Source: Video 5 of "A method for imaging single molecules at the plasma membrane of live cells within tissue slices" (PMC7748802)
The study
The authors cut fresh mouse and zebrafish hearts into live slices, label M2 muscarinic acetylcholine receptors with a tight-binding fluorescent ligand (Cy3B-telenzepine), and film single receptors at the plasma membrane by TIRF microscopy, which lights only a layer about 100 nm deep at the coverslip.

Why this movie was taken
It is an example of tracking individual receptors at the surface of a slice of mouse ventricle. Heart muscle cells and parasympathetic nerve fibres can both carry receptors that bind the ligand. Single panel; spots are labelled receptors. The colours appear to be a pseudocolour intensity scale (not explained in the caption). A still map of all detected trajectories (white lines on black) is inserted at the end; it is not part of the live recording. A clock in seconds is printed, starting at 0 s; playback is 0.5× real time. The frame rate of this movie is not stated. Scale bar 2 µm.

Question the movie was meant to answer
Where do individual receptors move on the slice surface, and what do their accumulated tracks show about the structures carrying them?

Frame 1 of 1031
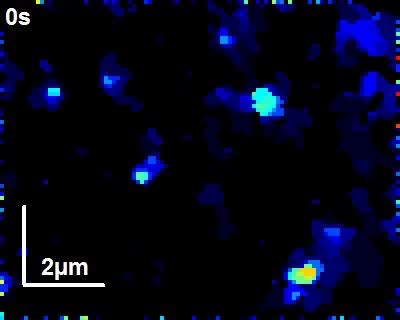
M2 muscarinic receptors are G-protein-coupled receptors in the plasma membrane. In the heart, acetylcholine from parasympathetic fibres activates them, and their Gi/o proteins then restrain adenylyl cyclase and, mainly in atrial and pacemaker cells, open GIRK potassium channels. How fast a receptor diffuses, and whether it pairs with others or is confined, shapes which G proteins and effectors it can meet. Here the receptors carry Cy3B-telenzepine, an antagonist, so the experiment follows the movement of occupied but inactive receptors rather than signalling. Following them in a fresh slice keeps the native membrane, and their paths should outline whatever carries them, either a myocyte surface or a nerve fibre.

At the start, labelled receptors lie sparsely where membrane comes within about 100 nm of the glass: a handful of separate spots with wide dark gaps between them. The dark areas may lack receptors, or their membrane may sit too deep to be lit. Most spots are small enough to be single receptors, but two are brighter, and one spans roughly 0.7 µm, too broad for one well-focused fluorophore; it probably holds several receptors or bound dye aggregate. Dim haze around some spots could be out-of-focus label or tissue autofluorescence. A single frame cannot yet show which receptors are mobile, or which cell type carries them.

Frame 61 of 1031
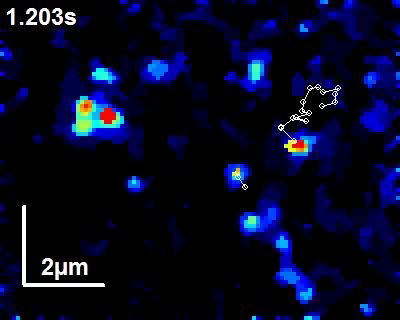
The labelled receptors are wandering laterally in fluid membrane, some of them quickly for a G-protein-coupled receptor. At about 20 ms per frame, one receptor covers a net distance of roughly 1.1 µm in about 0.3 s, turning often along its irregular track. That suggests Brownian diffusion of very roughly 1 µm²/s, a crude estimate from one short track but of the same order as the 0.6 µm²/s measured for M2 receptors in embryonic mouse heart slices [PMC3605596].

Other receptors behave differently. One group stays within about 1 µm in the last few tenths of a second, with a tangled path that could reflect transient confinement or simply chance. Two separate tracks, drawn at about 0.2-0.5 s and 0.7-0.9 s, follow almost the same oblique line but in opposite senses, the first ending at the line's lower end and the second working up it. A row of spots now lies nearby at a similar angle. A narrow carrier, perhaps a nerve fibre or membrane ridge, could explain this, and travel both ways points to diffusion along it.

The two bright spots from the start have not stayed in place, and small moving spots now reach similar or higher intensities, so brightness alone does not support my earlier suggestion of aggregates. Tracks end without showing whether the dye bleached or blinked, or the receptor left the illuminated layer.

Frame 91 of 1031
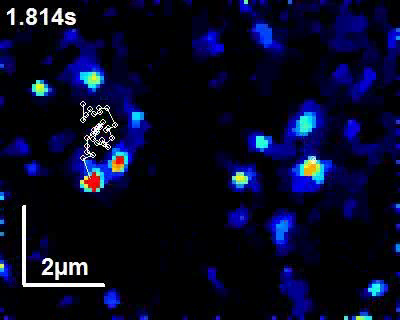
Receptors in this membrane do not share one mode of movement, and a single receptor can change pace. The receptor that earlier covered 1.1 µm then jittered within about 0.6 µm for 0.1-0.2 s before fading by 1.40 s. By 1.45 s two bright receptors about 0.6 µm apart stood beside that place; they overlapped as one broad spot near 1.49-1.53 s and were separate again by 1.57 s. One may be the faded receptor after blinking or a brief exit from the lit layer, but at least one other must have arrived, and their contact was short.

A central receptor shuttled for roughly half a second along a narrow oblique line under 1 µm long. Its path continues, at the upper end, the line that two earlier tracks followed before 0.9 s, so three runs now mark one route. This supports a narrow carrier or an elongated barrier, although the row of spots nearby has largely dispersed. A receptor in the separate crowded group instead wandered in two dimensions, with a tangled pause before moving on. Its final 0.5 µm jump ends beside another bright receptor, so the tracker may have swapped identities. Brief pauses could reflect cytoskeletal corrals or partner binding, but random diffusion produces them too.

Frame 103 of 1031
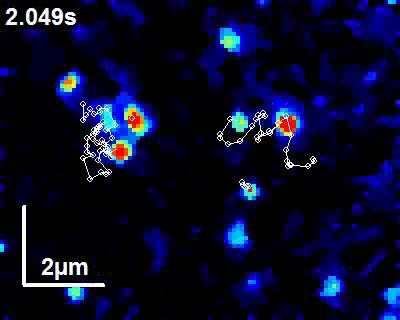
Receptors are exploring a continuous stretch of fluid membrane, with brief slow spells between longer excursions. One receptor moved about 0.6 µm sideways, stayed almost still near 1.85-1.89 s, then resumed and turned back on itself, ending about 1.2 µm from its start. Meanwhile its neighbour looped away through an area already partly visited. By 2.01 s the first receptor had reached the neighbour's earlier path without any visible lasting pairing, so they probably share one membrane patch. These tracks spread in two dimensions, which weakens a very narrow carrier here, though a broader fibre or myocyte surface both remain possible.

The first receptor dimmed near 2.01 s and brightened again by 2.05 s, perhaps through motion blur, a change in depth or blinking. A third receptor shifted only about 0.3 µm after about 1.97 s. In the crowded group, two or three receptors lie so close that the link after the earlier 0.5 µm jump remains uncertain.

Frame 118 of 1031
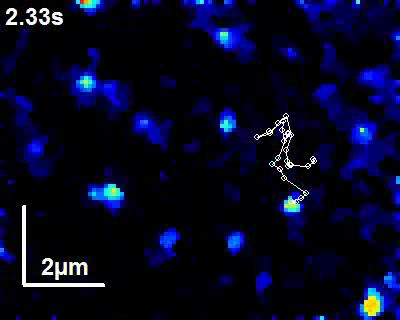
The receptors are switching from local wandering to fast excursions. The receptor that had turned back crossed its own earlier path, made one step of about 0.65 µm near 2.25 s, then slowed, ending roughly 2 µm from where it was 0.28 s ago. The third receptor, nearly still until now, travelled about 1.4 µm in roughly 0.1 s before its track ended.

A receptor from the crowded group likewise left its tangle of about 1 µm, moving more than 1.5 µm away by 2.29 s. If the identity held in that crowd, any confinement was brief, as expected for escape from a cytoskeletal corral or loose partner, though free diffusion also yields such bursts. It entered a previously dark area beside the group, so that gap is probably lit membrane that lacked receptors. The two groups of receptors therefore each occupy a patch of membrane at least 1.5-2 µm across; whether the dark space between the patches is also lit membrane is untested, because no track crosses it.

By 2.33 s only one drawn track remains. Near the neighbour's lost track a spot persists, so losing a track need not mean bleaching.

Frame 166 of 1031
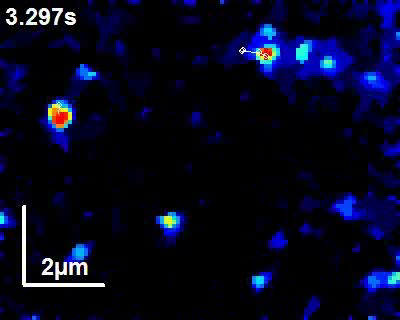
The receptors keep exchanging places within each patch, and the stretch crossed by the long track is nearly empty by 2.97 s, staying so at 3.30 s. Since receptors moved through it within the last second, its darkness reflects momentary vacancy rather than absent membrane, which supports a two-dimensional patch here.

Speed still varies. One receptor moved about 1.2 µm in under 0.2 s by 2.65 s. Two others lingered: one moved up and down a thin strip at that patch's edge from about 2.45 to 2.65 s, and one in the other patch kept to a strip only about 0.2 µm wide and 0.5 µm long until near 2.8 s, then moved on, ending roughly 1 µm from its start. A weak barrier or random diffusion would give either.

At 3.30 s four spots form a row about 2.6 µm long along the upper edge of the vacated patch, which may mark a membrane ridge or be a chance alignment. Two spots are now unusually bright, and the one about 0.6-0.75 µm across probably contains overlapping receptors. Similar numbers of spots remain, so bleaching has not clearly depleted the field.

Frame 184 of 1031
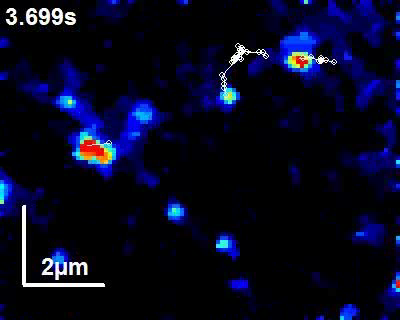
The membrane keeps its receptors mobile, and two or more of them repeatedly meet and part in one small patch. The broad bright spot that I suspected held overlapping receptors resolves by 3.38 s into two spots about 0.9 µm apart. A single compact spot follows at 3.46 s, then two about 1.4 µm apart at 3.50 s, then elongated bright shapes at 3.62 and 3.70 s. Weak, transient pairing is possible, as M2 receptors in cultured mouse cardiomyocytes are mostly monomers with a minority of reversible dimers [PMC3605596]. Chance overlap below the optical resolution would look the same, and identities may be swapping here.

The row of four spots has dispersed, yet receptors still move along its line, so a real guide now looks likelier than chance. One receptor lingered within roughly 0.3 µm at the row's end for about 0.15 s, then turned the corner and slid nearly 1 µm down an oblique path by 3.70 s. Another covered about 0.8 µm in the last 0.08 s, directly along the row.

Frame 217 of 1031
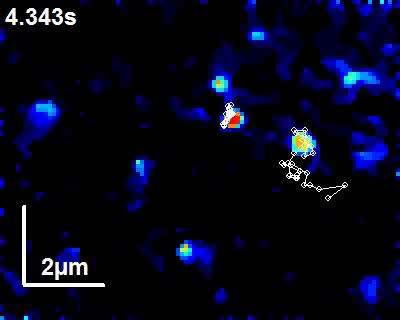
The receptors are again dividing their time between lingering and roaming, and close neighbours keep parting and rejoining. In the patch where receptors kept meeting, two spots stand roughly 0.7 µm apart at 3.74 s and 1 µm apart at 3.82 s, close up again by 3.90-3.98 s, and lie about 2 µm apart by 4.02 s. After that only one or two receptors are seen there, and at 4.22 s just one bright spot near the edge. This fits mobile receptors that overlapped or briefly associated, and argues against a fixed cluster.

One receptor stays within a strip about 0.5 µm long for over 0.4 s, at the same edge of the other patch where a receptor lingered at 2.45-2.65 s. The repeat makes a local guide, corral or tether more likely, though chance slow wandering remains possible. It brightens without leaving, perhaps because a second receptor arrives or its membrane moves closer to the glass. Nearby, the run along the former row reached about 1.2 µm by 3.90 s, nearly straight.

Another receptor wanders, pauses near 4.1 s, then moves on, ending roughly 1.5 µm from its start. A bright neighbour 0.9 µm away at 4.22 s is gone from its place by 4.34 s, so the two may have met or swapped identities. Its winding path crosses recently dark area, again showing two-dimensional membrane within this patch.

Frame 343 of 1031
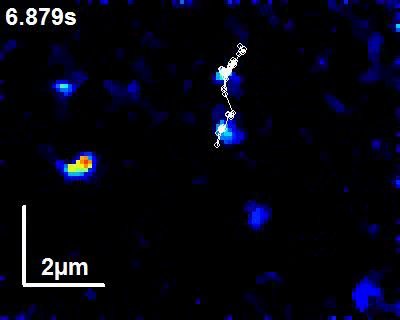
Receptors are now reusing narrow routes, which strengthens the case for guiding structures. By 4.75 s, the receptor that lingered in the narrow strip had extended its path to about 0.9 µm along the same line, and at 4.7-4.9 s its track made loops of up to about 0.8 µm into the neighbouring patch before returning. Either it passed between guide and patch, or the tracker briefly followed a second spot seen beside it. Some two seconds later, another tracked receptor moved obliquely, dwelt near the upper part of that line, then continued through the old strip, for roughly 2.5 µm overall within a band about 0.6 µm wide that bends with the line. A membrane ridge, groove or nerve fibre could channel both. A spot remains at the dwell site while another sits near the track's end, so two receptors may have been joined into one track.

Near 5.6 s a different receptor travelled about 1.2 µm along an almost straight path running crosswise. It retraces the run of 3.7-3.9 s and the earlier row of spots, so this is a second reused route, and its inner end approaches the top of the oblique one. Both run along the edge of the patch where other receptors still wander freely. Fewer spots are visible at 6.88 s, through bleaching, departure or chance.

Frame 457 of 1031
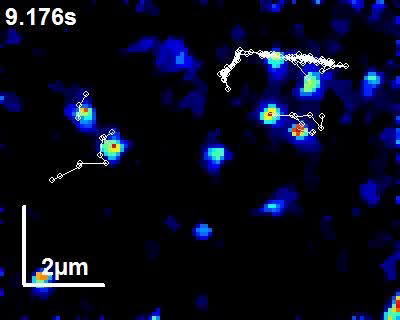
Some receptors now seem guided along a narrow, bent route, the strongest sign yet of a linear carrier. From about 7.6 s, one receptor moves along a crosswise arm, turns down an oblique leg, then doubles back by 8.41 s and runs along the arm to its far end before partly returning. Its path extends roughly 3.5 µm but mostly stays within about 0.2-0.3 µm. The oblique leg repeats the earlier route, which another track also followed at 7.24 s.

A second receptor extends the route. It slides more than 1 µm down the lower part of the old strip between about 8.3 and 8.65 s, turns at its foot by 8.69 s, and a receptor then lingers there at 8.8-9.0 s, about 0.5 µm along a crosswise continuation pointing toward the other patch. The narrow path therefore does not stop at this patch.

The back-and-forth suggests diffusion nearly confined to one dimension, not motor-driven transport. A thin nerve fibre, membrane ridge or fold could do this; the movie cannot tell which. A sheet alone does not suffice, though other receptors still wander in two dimensions, making a tangle over 1 µm long by 8.41 s. The arm receptor's final departure from the line may be a tracker mislink.

More spots are visible than at 6.88 s, so lasting bleaching did not explain that low count.

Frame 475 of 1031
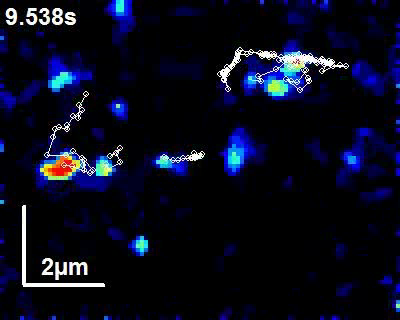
Receptors keep returning to the bent route, but they also wander just beside it, so its arm now looks less like an isolated thin fibre. Two spots share the crosswise arm near 9.30 s. Others move up to about 0.6 µm to one side, and a drawn track leaves the arm in that direction. The arm could instead be a fold, or the edge of a wider lit membrane patch; tracker swaps among these close receptors remain possible.

Beyond the foot of the route, a receptor again lingers where one settled at 8.8-9.0 s, within about 0.2 µm, then shifts roughly 0.8 µm along a nearly straight line between 9.42 and 9.50 s and stays near its end. Free diffusion could make such a step, but it continues the path of the receptor that turned the foot at 8.69 s, so the narrow route may lead on toward the crowded patch. In that patch another receptor travels obliquely, then turns sharply where two spots overlap near 9.34 s, so its second leg may belong to the other receptor. By 9.54 s the crowd there forms a spot nearly 1 µm wide, probably because receptors about 0.9 µm apart 0.04 s earlier have converged; this does not establish binding.

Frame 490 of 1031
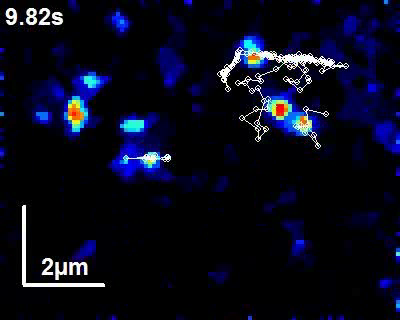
Receptors beside the bent route now show two behaviours: one stays on it while another appears to wander off into open membrane. The first slides roughly 1 µm along the crosswise arm toward the bend between 9.54 and 9.82 s, staying within its narrow band. The second leaves the side of the arm, wanders in two dimensions up to about 2 µm away, then partly returns. If its identity held, the arm probably joins a wider sheet as a fold or edge. However, another spot lay nearby during the departure, so the tracker may have switched receptors.

The receptor that had shifted along a nearly straight line, or its successor, now extends that line in a new track, about 1.9 µm in all. It runs from the foot of the bent route to the border of the crowded patch, so guidance by a narrow structure spanning the gap now looks likely, though the last leg may be a mislink.

The broad spot nearly 1 µm wide had dimmed and broken up by 9.58 s, so its convergence was brief.

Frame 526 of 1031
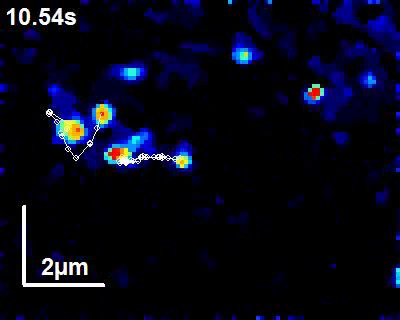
A second crosswise line now looks like a real guide for receptors. The one that had been shifting along it, or its successor, holds within about 0.4 µm from 9.98 to 10.22 s. It then slides to the far end by 10.54 s, leaving a path about 1.5 µm long and only 0.1-0.2 µm across. This retraces the line seen at 9.82 s, strengthening the case for a fold, groove or fine process that restricts diffusion sideways, though a second receptor came within about 0.7 µm and may have been substituted.

Beside it, receptors appear to meet and part repeatedly: two bright spots give way to one very bright spot at 10.06 s, and another broad one at 10.30 s gives way to two about 1 µm apart by 10.46 s. Brief association or optical overlap fits equally. The V-shaped track there may join different receptors.

At the bent route, a spot remains near the bend after the old tracks are cleared, so their disappearance does not mean the route emptied.

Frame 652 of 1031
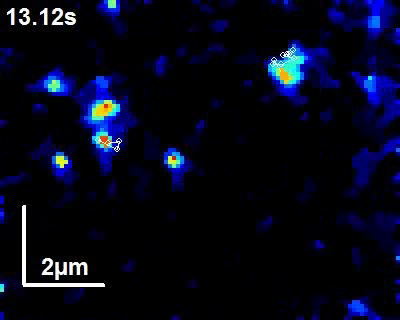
A receptor passes from the strip at one patch's edge onto the line leading toward the other patch, the clearest link between them so far. It shuttles within a strip about 0.9 µm long and 0.3 µm wide until 12.23 s, slides down to the strip's foot by about 12.5 s, turns sideways, and by 13.00 s has moved about 1.3 µm along the second crosswise line in one continuous track. At 13.12 s a lone receptor, probably the same one, sits on that line. The strip and the line therefore behave as one continuous narrow membrane, such as a fine process or a fold. Almost no other receptor is near the track, which makes a mislink unlikely.

The crowded patch meanwhile empties and refills. Two bright receptors about 0.7 µm apart at 10.98 s give way by 11.43 s to three separate ones and a closed loop of track about 1 µm across. The loop could trace the rim of a membrane pit or fold, but swaps among close neighbours could draw it too. The patch is dark for only about 0.2 s, from 11.79 to 11.95 s; a receptor is back by 11.99 s and several are present at 13.12 s. The vacancy therefore was not lasting bleaching: receptors probably moved in from nearby membrane, although dye blinking may contribute. Elsewhere, a broad bright patch about 0.8 µm wide probably holds overlapping receptors.

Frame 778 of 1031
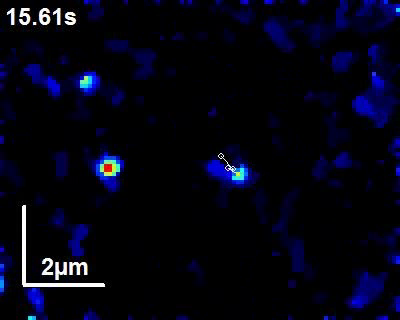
Receptors cross the gap between the two patches along the narrow line and then try both of its branches. A lone receptor shuttles along the line, reaching the border of the crowded patch at about 13.5 s, and its track covers about 1.3 µm of the line in a strip under 0.2 µm wide by 13.92 s. From 14.49 to 14.69 s a receptor crosses in the opposite sense, about 1.7 µm in 0.2 s. A receptor is then tracked on the oblique branch just past the junction at 14.8-14.9 s, on the foot of the edge strip from 15.05 to 15.35 s, and on the oblique branch again by 15.45 s. If this is one receptor, it sampled the whole fork within a second, as one-dimensional diffusion on a branched process would allow; gaps between tracks and spots in the adjoining patch leave room for a swap.

In the crowded patch, a tangle about 1.7 µm wide at 13.52 s shows two-dimensional membrane where the line ends, if receptors were not swapped. Three bright receptors form a touching, curved chain at 13.92 s; two remain in contact at 14.37 s, separate to about 1.1 µm by 14.81 s, and one clear spot is seen at 15.21 s. This fits brief encounters or overlap, not a stable oligomer. That last receptor's track contains an abrupt step of about 0.8 µm, probably a mislink.

Elsewhere, one receptor wanders over roughly 1 µm of recently vacant membrane at 14.37 s. Only three distinct spots remain at 15.61 s.

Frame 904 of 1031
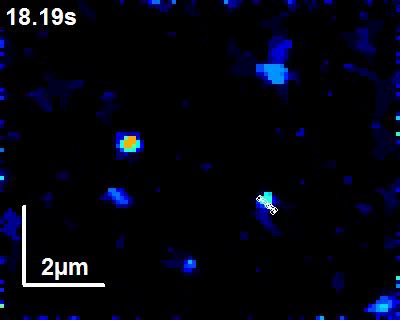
Receptors are now shuttling along the narrow oblique branch, the clearest repeated guidance so far. A receptor entering from the junction at 15.6 s moves down it, and a spot lies well down the branch by 15.98 s. By 16.50 s a track runs about 0.9 µm along it with the receptor at the lower end. At 16.90 s a track of about 1.3 µm covers nearly the same line with a receptor at the upper end, and runs of about 1 µm and 0.5 µm follow by 17.75 and 18.19 s. About 2.9 µm is marked out, mostly 0.1-0.2 µm across, and it is the same line that receptors followed in the first two seconds, so the carrier has stayed in place. Movement both ways suggests diffusion along a fine nerve process, fold or groove rather than directed transport, though one receptor could have made several of these runs.

About 1.7 µm away, in the larger patch, another receptor travels roughly parallel and returns by 17.75 s, over a 2 µm span but in a looser band up to 0.5 µm wide. This may be a broader strip with shared alignment or ordinary wandering; a close neighbour leaves its identity uncertain.

Only two clear spots at 16.50 s become about five by 18.19 s, so receptors still appear in the lit membrane. Even so, counts of bright spots from 16 to 18 s average only about half those of the first ten seconds, as expected if bleaching now outpaces resupply.

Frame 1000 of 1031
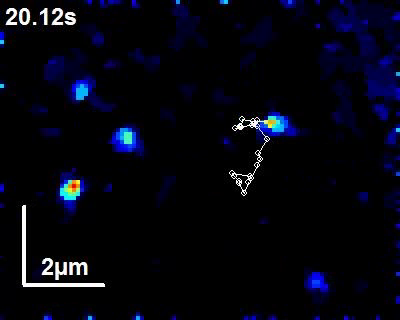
Receptors still use the narrow oblique branch while others roam the larger patch beside its upper part. From 18.51 to 18.71 s a receptor slides down to the branch's lower tip in a thin track with nothing tracked on either side. Later, one receptor makes a triangle about 0.5 µm across, some 0.5 µm from the line, by 19.80 s. By 20.12 s it has travelled more than 1 µm away at a steep angle, then shuttled within a crosswise strip about 0.8 µm long and 0.2 µm wide. This receptor moves within the patch where others have wandered in two dimensions, so it shows that the branch skirts the patch near the junction, not that the branch is a fold of it. A local barrier could explain the narrow strip, though one short visit may be chance.

From 19.5 to 19.8 s another receptor makes a narrow crosswise run of about 0.8 µm in a separate place, a little beyond the branch's tip. It may lie on a further piece of the same process or on another thin structure.

Encounters in the crowded patch remain brief. Two bright spots merge into a broad patch at 19.48 s, which is nearly dark by 19.80 s; three receptors sit well apart in and around that area by 20.12 s. This fits overlap or transient contact followed by exchange, with blinking possible, and not a stable cluster.

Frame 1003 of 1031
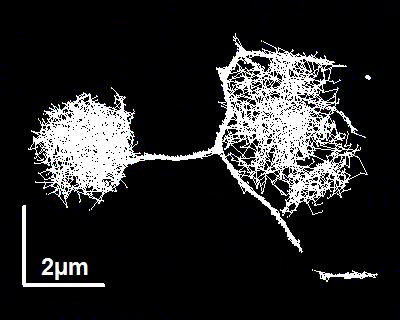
The accumulated tracks show that receptors diffuse over two separate patches of membrane joined by a fine branching process. This is a still summary, not a new event; nearly all of it was drawn during the recording. Tracks fill a rounded patch about 2.5 µm across and an irregular one about 3.5 by 4 µm, so receptors there explore two dimensions. Between them they keep to a line about 2 µm long and 0.1-0.2 µm wide, which splits into an oblique branch and one running around the larger patch's margin. In the authors' simulated cell, free diffusion on cylinders 0.1 and 0.2 µm thick draws lines of about this width, so a very thin tube of membrane is enough to explain it.

The connecting and oblique segments have no tracked membrane beside them, unlike a fold in one broad sheet. Swellings linked by a thin branched process would fit a parasympathetic fibre with varicosities. However, the authors' other mouse ventricle slice shows many rounded receptor-bearing contact areas about 1.5-3 µm across, so the patches could equally be ordinary cell footprints and the lines thin extensions of those or other cells. No nerve or myocyte marker decides this.

A separate strip about 1.5 µm long may continue the process where it lifts from the glass. Dense tracks reflect repeated visits, not necessarily clusters.

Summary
M2 receptors are membrane proteins that diffuse laterally, so membrane shape and obstacles set which partners they can meet. Here they carry an antagonist, so the movie shows mobility, not signalling. From 0 s, sparse receptors appear in the TIRF layer, and within the first two seconds some already follow a narrow oblique line while others wander in two dimensions. By about 2.3 s some move more than 1 µm in a few tenths of a second. Pauses stay brief, and neighbours overlap and separate (3.4-4.2 s, 13.9-15.2 s) without a lasting cluster. From 3.7 s on, and most clearly from 7.6 to 9.2 s, receptors shuttle along a bent path at one patch's margin. A tracked receptor passes from that margin onto a crosswise line (12.2-13.0 s), and another crosses the line in the opposite sense (14.5-14.7 s). At 15.6-18.7 s they run both ways along the oblique line again, which suggests one-dimensional diffusion, not directed transport. Crowded areas empty for a fraction of a second and refill (11.8-12.0 s), so receptors keep exchanging, although bright spots fall to about half by the last four seconds, probably through bleaching. The closing map places these lines in a fine branching structure joining two wider patches.

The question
This movie answers the question partly. It shows clearly where tracked receptors move: in two dimensions across a rounded patch about 2.5 µm wide and a larger one of about 3.5 by 4 µm, and nearly in one dimension along the connecting process, its oblique branch and the larger patch's margin. Frame 1003 shows this best. Frame 457 shows a live track along the margin, and frames 609-647 show one receptor passing from the margin onto the connecting process. The identity of the carrier remains open. A parasympathetic fibre with varicosities is plausible, though the larger patch is probably big for a varicosity. Rounded contact areas of 1.5-3 µm are common in the authors' other mouse ventricle slice, and circular cell footprints were reported in earlier TIRF work on slices [PMC3605596], so cells touching the glass and linked by thin extensions fit as well. No nerve or myocyte marker is present.

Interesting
A narrow track runs along the larger patch's margin (frames 457, 1003). A fibre may cross or edge a separate membrane, or the patch may be the process's own flattened expansion. The margin's continuity with the connecting process is seen live, but its continuity with the patch is uncertain, because apparent departures near 4.7-4.9 s and 9.3-9.8 s may be mislinks. Nerve and myocyte markers, followed by electron microscopy of the same site, could decide.

Receptors repeatedly meet and part, notably at 3.4-4.2 s and 13.9-15.2 s. This may be transient dimerisation, as reversible M2 dimers are reported in cultured cardiomyocytes [PMC3605596], but chance overlap is equally likely. Two-colour ligand labelling, with encounter lifetimes compared against simulated independent diffusion in the same geometry, would test it.

Several spots lie outside the mapped tracks, including well below the two patches at 2.33 s (frame 118). They are mostly dim and become about ten times rarer over the recording, whereas bright spots in the patches fall by roughly half or less, so many are probably not membrane receptors like the tracked ones. For a zebrafish slice the authors attribute such spots to dye binding the coverslip, bleaching or blinking; that is likely here too, though receptors seen too briefly to track are possible. Atropine-blocked controls and looser track-length limits would help.

